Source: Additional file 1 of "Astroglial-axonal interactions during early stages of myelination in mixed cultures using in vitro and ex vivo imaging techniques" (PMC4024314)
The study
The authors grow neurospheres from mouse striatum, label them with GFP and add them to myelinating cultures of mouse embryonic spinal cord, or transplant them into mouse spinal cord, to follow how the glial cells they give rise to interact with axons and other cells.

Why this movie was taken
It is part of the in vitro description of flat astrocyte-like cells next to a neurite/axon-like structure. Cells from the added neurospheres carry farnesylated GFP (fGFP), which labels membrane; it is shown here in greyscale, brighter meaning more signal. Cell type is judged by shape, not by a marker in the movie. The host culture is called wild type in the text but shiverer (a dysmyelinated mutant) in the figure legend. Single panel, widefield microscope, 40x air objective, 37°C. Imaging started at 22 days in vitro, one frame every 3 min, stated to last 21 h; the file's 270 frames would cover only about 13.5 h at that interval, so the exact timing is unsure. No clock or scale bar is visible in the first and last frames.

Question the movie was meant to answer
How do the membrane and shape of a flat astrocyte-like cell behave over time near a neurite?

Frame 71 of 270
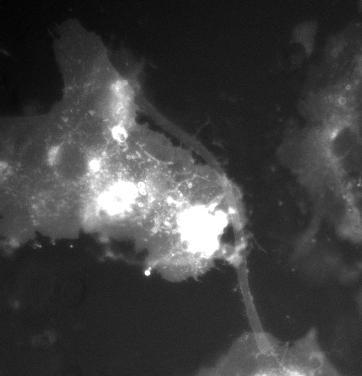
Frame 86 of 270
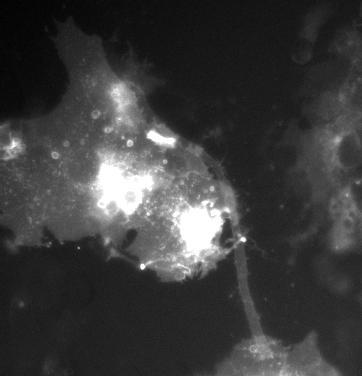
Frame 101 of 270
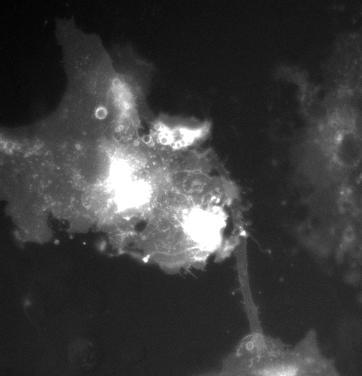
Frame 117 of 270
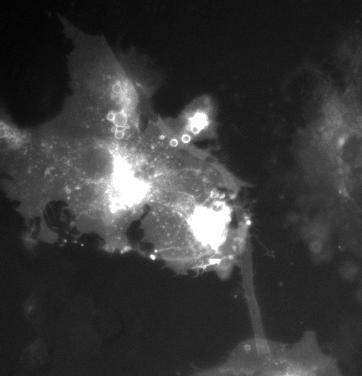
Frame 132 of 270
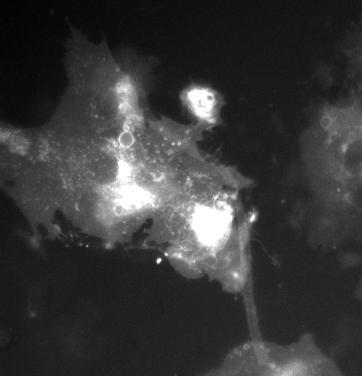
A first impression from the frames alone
A membrane-rich, vacuolated body emerges from the newly sealed sheet-strand contact and separates as a motile cell or large fragment. Frames show no comparable bright object here at 77, a saturated bar at 85-86, a vacuole-filled mass at 93-101, a condensed body at 108-117 and an almost detached, shape-changing body at 123-132. It then stays beside the sheet, reshaping its veil to the end. Three readings remain open: a hidden small cell (e.g. a progenitor or label-laden phagocyte) crawling out from under or over the sheet; a giant ruffle pinched off as a cytoplast; or a cell descending from above. Its appearance at the site where the sheet had just met and shifted the strand may be coincidence, but could mean that contact displaced or shed it. The background does not describe an emerging cell.

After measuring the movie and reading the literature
Cell edge folds up, forming a vacuolated lobe
In one event, a bright body that seems to crawl out from a flat glial cell is most likely a large fold of that cell's own edge, which gains vacuoles and never visibly separates from the cell; the paper already reports it as a membrane protrusion.

The tests that would settle this, a nuclear dye, a fluid tracer, an actin label and a z-stack, are not in the file. It is also one event. What follows is limited by that.

The first reader saw a bright vacuole-filled body emerge where a flat glial sheet had closed against a strand, then separate. Emergence is real; separation is not shown; and the paper already reports the body.

The site keeps the sheet's grey level, 81-95, until frame 83, then rises to 105, 184, 225 and 254 by frames 84, 85, 86 and 88. Single frames show a loop, a line, a bar, then a mass. A bright cell hidden by so thin a sheet should have shown through in widefield, though that is inference, and an unlabelled phagocyte would not have shown. Focus, drift and repeated frames do not explain the change.

The body later lies beyond the strand but no gap opens. In 153 of 153 frames from 118 to 270 the path to the sheet stays at or above 77.7 grey, against a maximum of 49 to a separate cell. A neck is visible in all 16 frames around the weakest point. Overlap of two cells could look alike.

I think the sheet's own edge folded and enclosed vacuoles, at about 65%. Ruffles sealing into macropinosomes are known in other cells. Small bright folds or patches turning into rings occur in this sheet, clearly at 5 of 21 other sites of sudden brightening, ambiguously at 6, not at 10 (examples). But 0 of 21 left a lasting lobe, so scale and persistence remain unexplained.

The lumen cuts both ways. It opens at 163-165, reaches about 35 px and falls to 16-20. Shrinkage favours a vacuole. Yet its opening size resembles the one nucleus I could measure, roughly 28 px, and it then stays stable, so a small separate cell keeps about 15%.

Contact with the strand as a cause is not supported. Other strand-side brightenings made no vacuoles or lobe in 0 of 4 cases, and clear flash-ring events arose elsewhere.

The text says a protrusion of about 10 μm formed from the main membrane and crossed the neurite, and Fig. 3 marks this body. Fig. 4 and Additional file 2 show a balloon, not this sequence; Fig. 2 shows nothing similar. The group's 2012 paper reports membrane bubbles on neurites in oligodendrocyte-like cells. What is left is descriptive detail: onset as a fold, vacuoles, no visible gap and a shrinking lumen, all seen once.

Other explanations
1. Separate donor cell crawling out: about 15%. For: long life, spreading veil, lumen of nucleus-like size on opening and a ring still present at the end. Against: no bright object in the footprint before 84; no gap in 153 of 153 frames; lumen halves in diameter.
2. Unlabelled host phagocyte (e.g. microglia) taking up labelled membrane at the edge: about 8%. It would have been invisible before; explains sudden label, vacuoles and fading. The 2012 paper reports a labelled cell engulfed by a microglia-like cell. Against: first sign is a thin fold; neck persists.
3. Fully pinched-off anucleate fragment: about 5%. Against: no gap in 153 of 153 frames.
4. Pressure-driven bleb, the authors' word: about 4%. For: round at 165-177. Against: starts as a line and becomes full of vacuoles; actin and pressure were not measured.
5. Descending cell or focus artefact: about 1%. No out-of-focus disc in frames 78-84; no focus jump.
About 2% is left for something else.

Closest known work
Nearest: PMC4024314 (source, opened) reports this same event as a protrusion of the main membrane and bleb. Left over as description: fold-first onset, vacuoles, no visible gap, lumen shrinkage, all n = 1.
PMC3267745 (same group 2012, passages opened): farnesyl-GFP membrane bubbles moving along neurites, and a membrane that ruffles and forms 'flaps/bubbles' in oligodendrocyte-like cells. Differs in cell type; no vacuole-filled necked lobe in the passages returned.
PMC8355319 (passages opened): ruffles of several shapes collide and seal into macropinosomes, with membrane label staying on new vesicles. Same kind of process if the inference is right; different cells, no lasting lobe in passages read.
Abstracts only: PMC5481797 (circular dorsal ruffles); PMC9630563 (macropinosomes break into smaller vesicles); PMC13419584 and PMC4552846 (anucleate motile or blebbing fragments), which are detached, unlike anything shown here.

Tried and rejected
Hidden bright or blurred incoming object in frames 70-84: not found. Repeated frames, drift, focus: do not explain it. Gap between body and sheet: 0 of 153 frames, with a separate-cell control that reads much lower. Contact as trigger: 0 of 4 other strand-side brightenings made vacuoles or a lobe. Small events as a full model of the large one: only 5 of 21 clear, 0 of 21 lasting. Nuclear size comparison: 1 of 3 profiles usable, so it does not exclude a nucleus. Repeat in Additional file 2: not found. Nine literature searches found no closer match than the papers listed.

